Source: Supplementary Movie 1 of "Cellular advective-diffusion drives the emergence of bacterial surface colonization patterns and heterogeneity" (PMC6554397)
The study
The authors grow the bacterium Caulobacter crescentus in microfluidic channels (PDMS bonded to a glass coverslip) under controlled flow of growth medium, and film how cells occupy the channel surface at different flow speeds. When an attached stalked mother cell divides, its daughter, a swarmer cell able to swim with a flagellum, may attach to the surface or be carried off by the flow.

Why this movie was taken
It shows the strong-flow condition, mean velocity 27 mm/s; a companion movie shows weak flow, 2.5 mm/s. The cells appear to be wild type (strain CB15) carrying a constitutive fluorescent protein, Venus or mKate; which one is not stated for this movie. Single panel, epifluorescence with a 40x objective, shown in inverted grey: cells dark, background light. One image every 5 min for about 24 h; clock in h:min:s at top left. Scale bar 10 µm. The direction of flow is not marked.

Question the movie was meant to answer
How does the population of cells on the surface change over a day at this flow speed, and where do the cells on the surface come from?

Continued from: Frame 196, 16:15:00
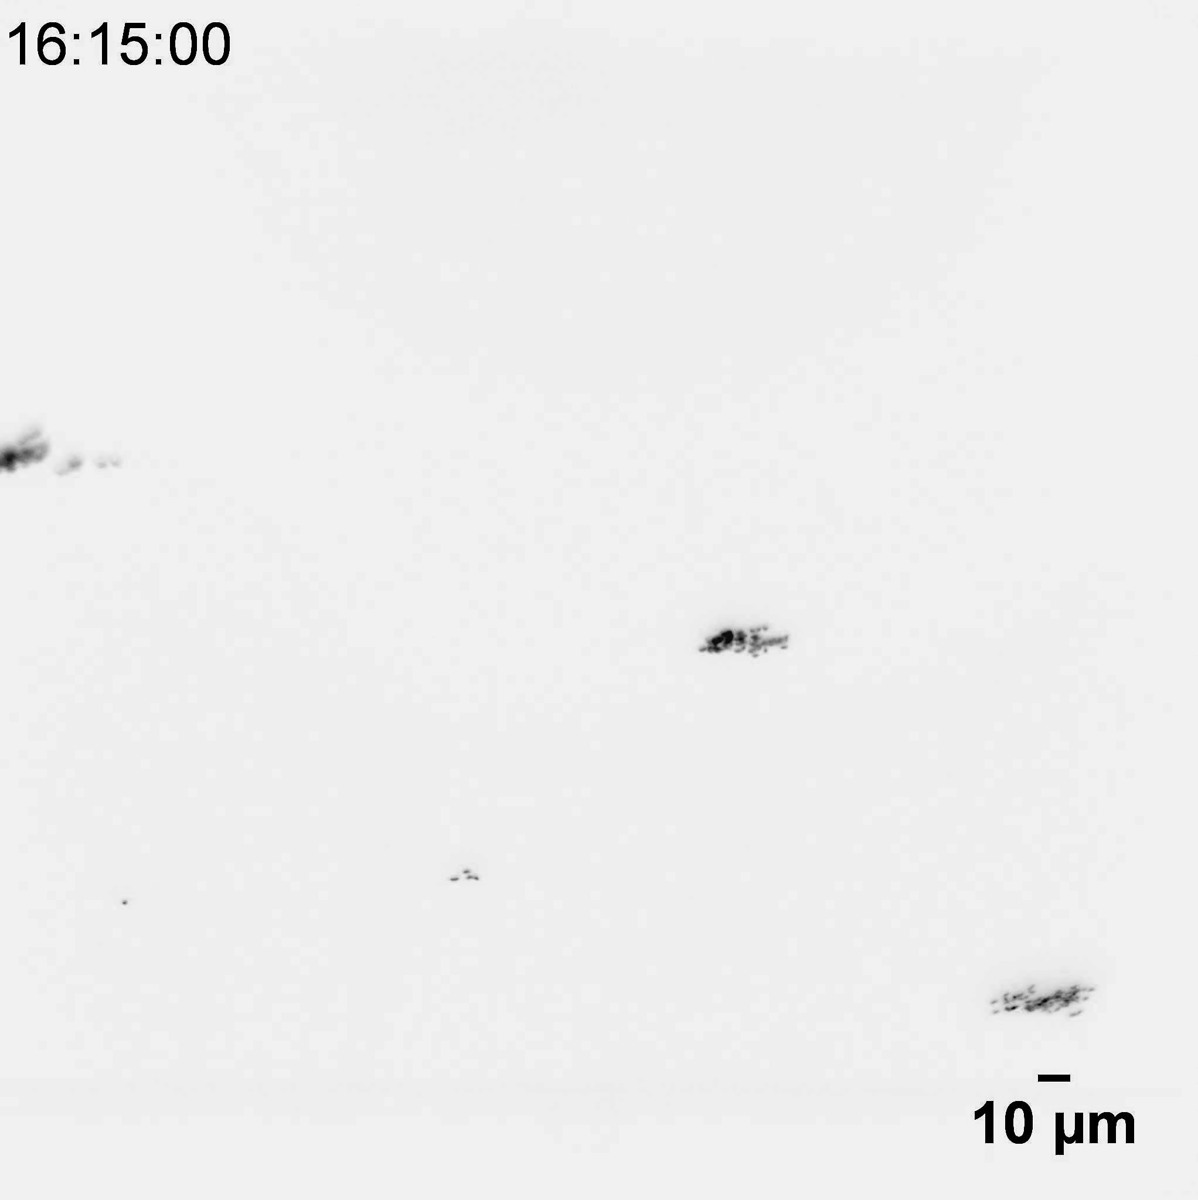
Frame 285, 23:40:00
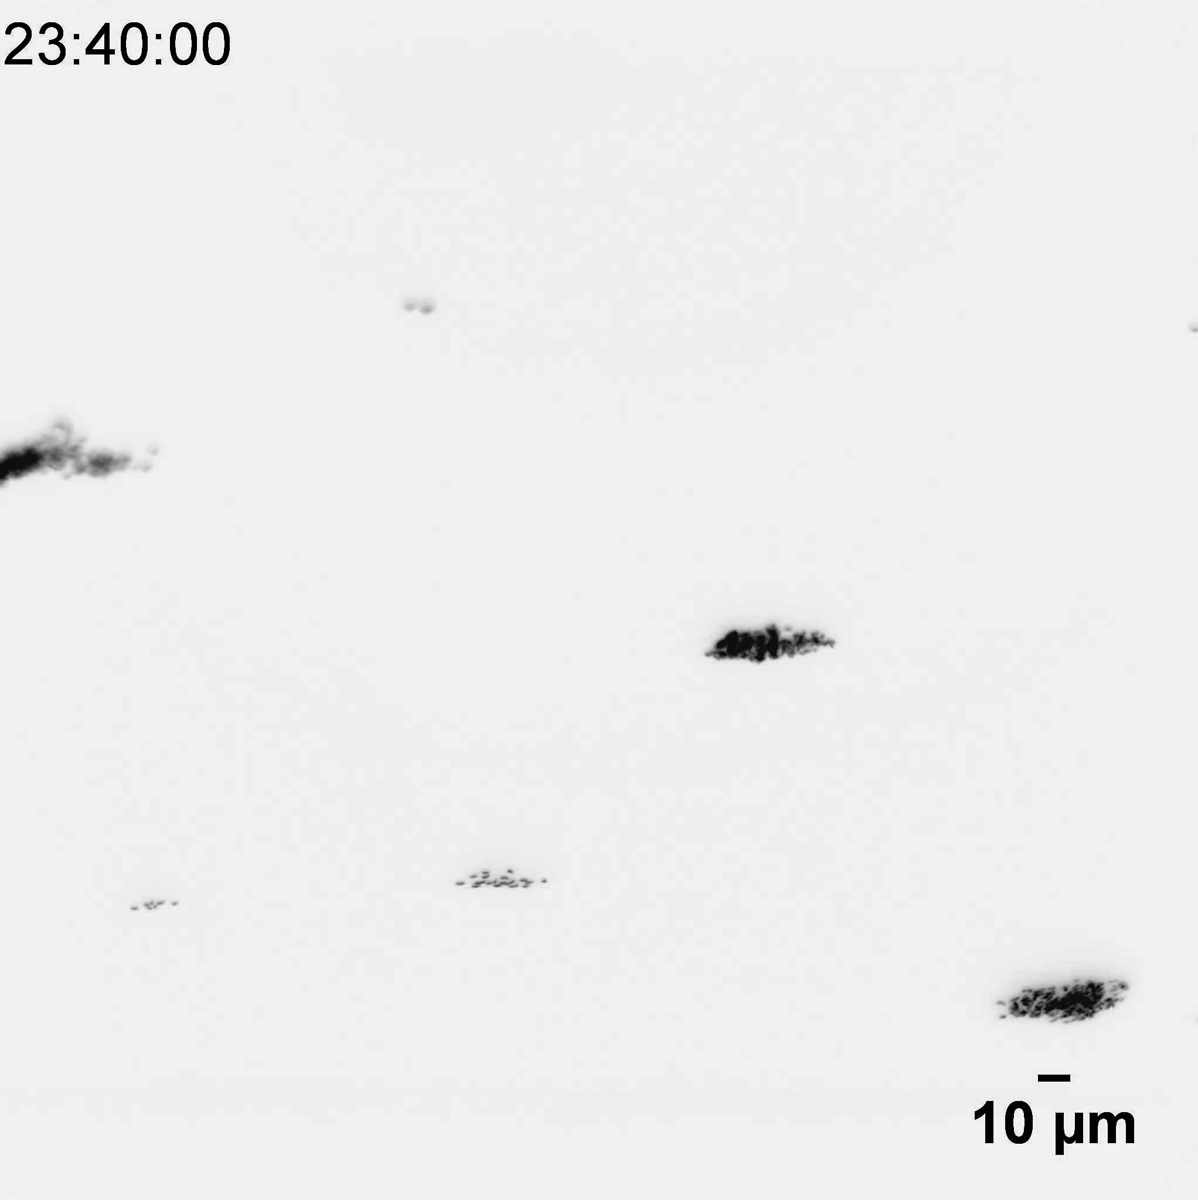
Surface occupation is still growing mainly by local descent, and the two arrivals repeat what the founders did. The lone cell has become a file of about six. It divided at 18:40, 20:10, 21:55 and 23:35, every 90 to 105 min; the first and third newborns stayed, while at 20:10 and 23:35 the mother shortened and her newborn was gone. The group of four, one arrival's family, is a streak of roughly 15 to 20 cells, although its founder also lost a newborn at 17:40. Both families extend toward the same side as the older colonies, strengthening the inference that this side is downstream.

Each founder colony keeps its upstream end and lengthens to about 40 µm, reaching about 14 to 16 µm in width. Their fluorescence rises only about 2.8-fold in seven hours, when a 2 h doubling would give more than tenfold, so most newborns are probably lost from the crowded colonies, unless crowded cells also grow more slowly. Much of the gain is infilling, especially in the mid-channel colony, where cells can no longer be told apart and may be stacking.

Colonization from elsewhere remains rare. A blurred cell, slightly out of the focal plane, settled at 16:35 and has become a pair. Two more cells appeared at the downstream field edge at about 21:25, one of them some 20 µm beyond the tip of a founder colony.

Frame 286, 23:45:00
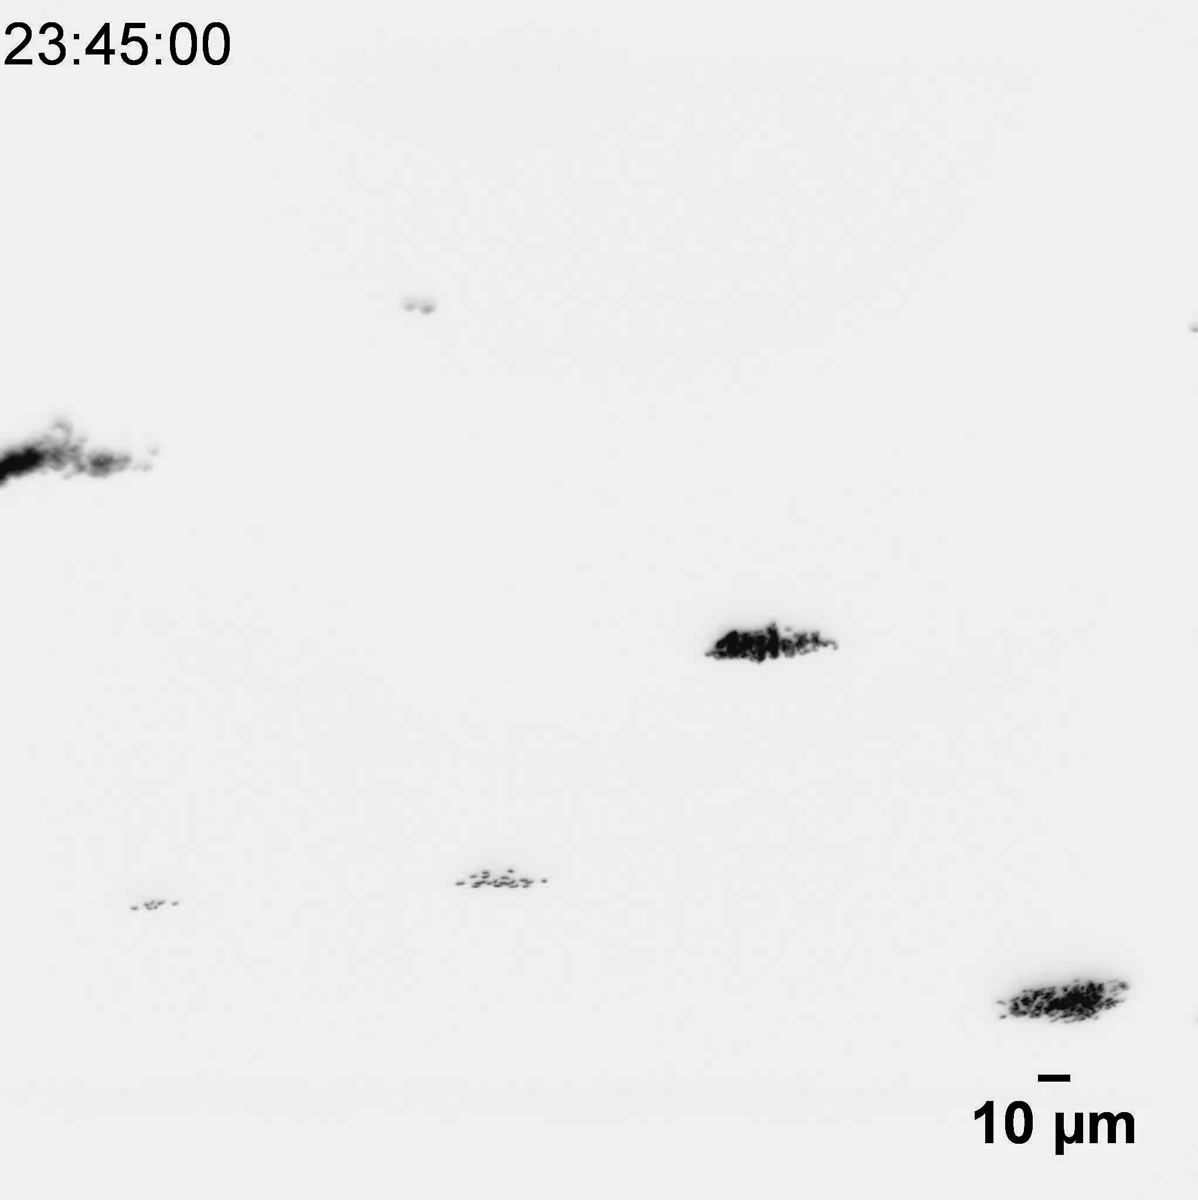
Over these 5 min the surface population changes very little: every colony keeps its place, the file of about six and the streak of 15 to 20 gain no clear member, and no cell settles on open glass. The blurred pair also stays put, so those cells are attached rather than passing by.

The one clear gain is beside the crescent founder's colony, where a small cell now stands on glass just off the downstream flank, a spot that was bare at 23:40. Its size and place fit a newborn that has just left a mother at the colony margin and is touching down, though an arrival from upstream is not excluded and one frame cannot show that it will hold. At the downstream tip of the mid-channel colony the end cell looks hooked and reaches about 1 µm farther, which could be a newborn swinging against the glass or a curved cell changing its tilt.

Quiet colonies need not mean idle cells. With cycles near 100 min and cells out of phase, a colony of about a hundred should divide several times in 5 min. Most of those births are probably hidden by crowding or lost to the flow.

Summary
Stalked Caulobacter mothers, presumably anchored by holdfast, act as fixed sources of newborns, and each newborn either anchors nearby or is carried off. Two founders held their places on almost bare glass from 00:00. The mid-channel founder divided by about 01:30 with her daughter probably retained, since no fluorescence was lost. The other first divided at 03:05, and her daughter settled about 6 µm to one side.

By 16:15 each founder had a streak about 30 µm long, extending to the same, probably downstream, side. Single cells had landed at 10:25 and 16:10. By 23:40 their families numbered 15 to 20 and about six, while the founder colonies reached about 40 µm by 15 µm and filled in. At 23:45 a small cell appeared just off the flank of one of them.

The likely cycle is that flow holds newborns close to the glass just beyond their mothers, where pili and then holdfast anchor them and they become mothers themselves. The movie shows newborns staying or vanishing, but not the pili, holdfast or forces involved.

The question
Over the day the surface population rises from two cells to several dense, separated families, with most glass still bare (00:00, 16:15, 23:45). Most surface cells descend from nearby attached mothers: kept newborns can be followed at 03:05, 04:50, 06:25, 14:00, 15:45, 18:40 and 21:55. Other newborns vanish within one 5 min interval, as at 12:15, 17:40, 20:10 and 23:35. Outside arrivals are few, but they seed new families. In other work, attachment of free swarmers stopped above 5 mm/s (PMC6581867), which fits.

Lineages become untraceable once the colonies are crowded, and the flow direction is inferred. In the 2.5 mm/s companion, scattered cells rise from a few tens to over a hundred in the first 5 h and later cover the field, which supports flow as the cause. That movie starts with many more cells, so the comparison is not clean.

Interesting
1. Families of different ages lengthen at similar rates, roughly 1.3 to 3 µm per hour. With cycles near 100 min, the leading edge advances about one or two cell lengths per generation, as expected if tip cells place newborns within reach of their own bodies. Moderately sure. Compare straight crescentin mutants.

2. Of 11 early births to three isolated mothers, seven newborns stayed and four vanished. A separate flow-channel study scored 130 wild-type newborns attaching and 119 washed out (PMC6581867). One founder's colony doubled every 2 h until 07:30 with no visible loss, but both founder colonies took nearly 5 h to double after 16:15. Retention may fall as glass beside mothers fills, although slower growth in the crowd would look the same. Moderate confidence. Score births at the colony rim and interior separately, including in pili and flagellum mutants.

3. Lost newborns rarely resettle nearby. Glass stays bare for over 100 µm beyond the mid-channel colony, although one cell settled some 20 µm beyond the other founder colony at about 21:30. Fairly sure of the rarity, less of the cause. Tag colonies with different fluorescent proteins and look for their descendants farther downstream.

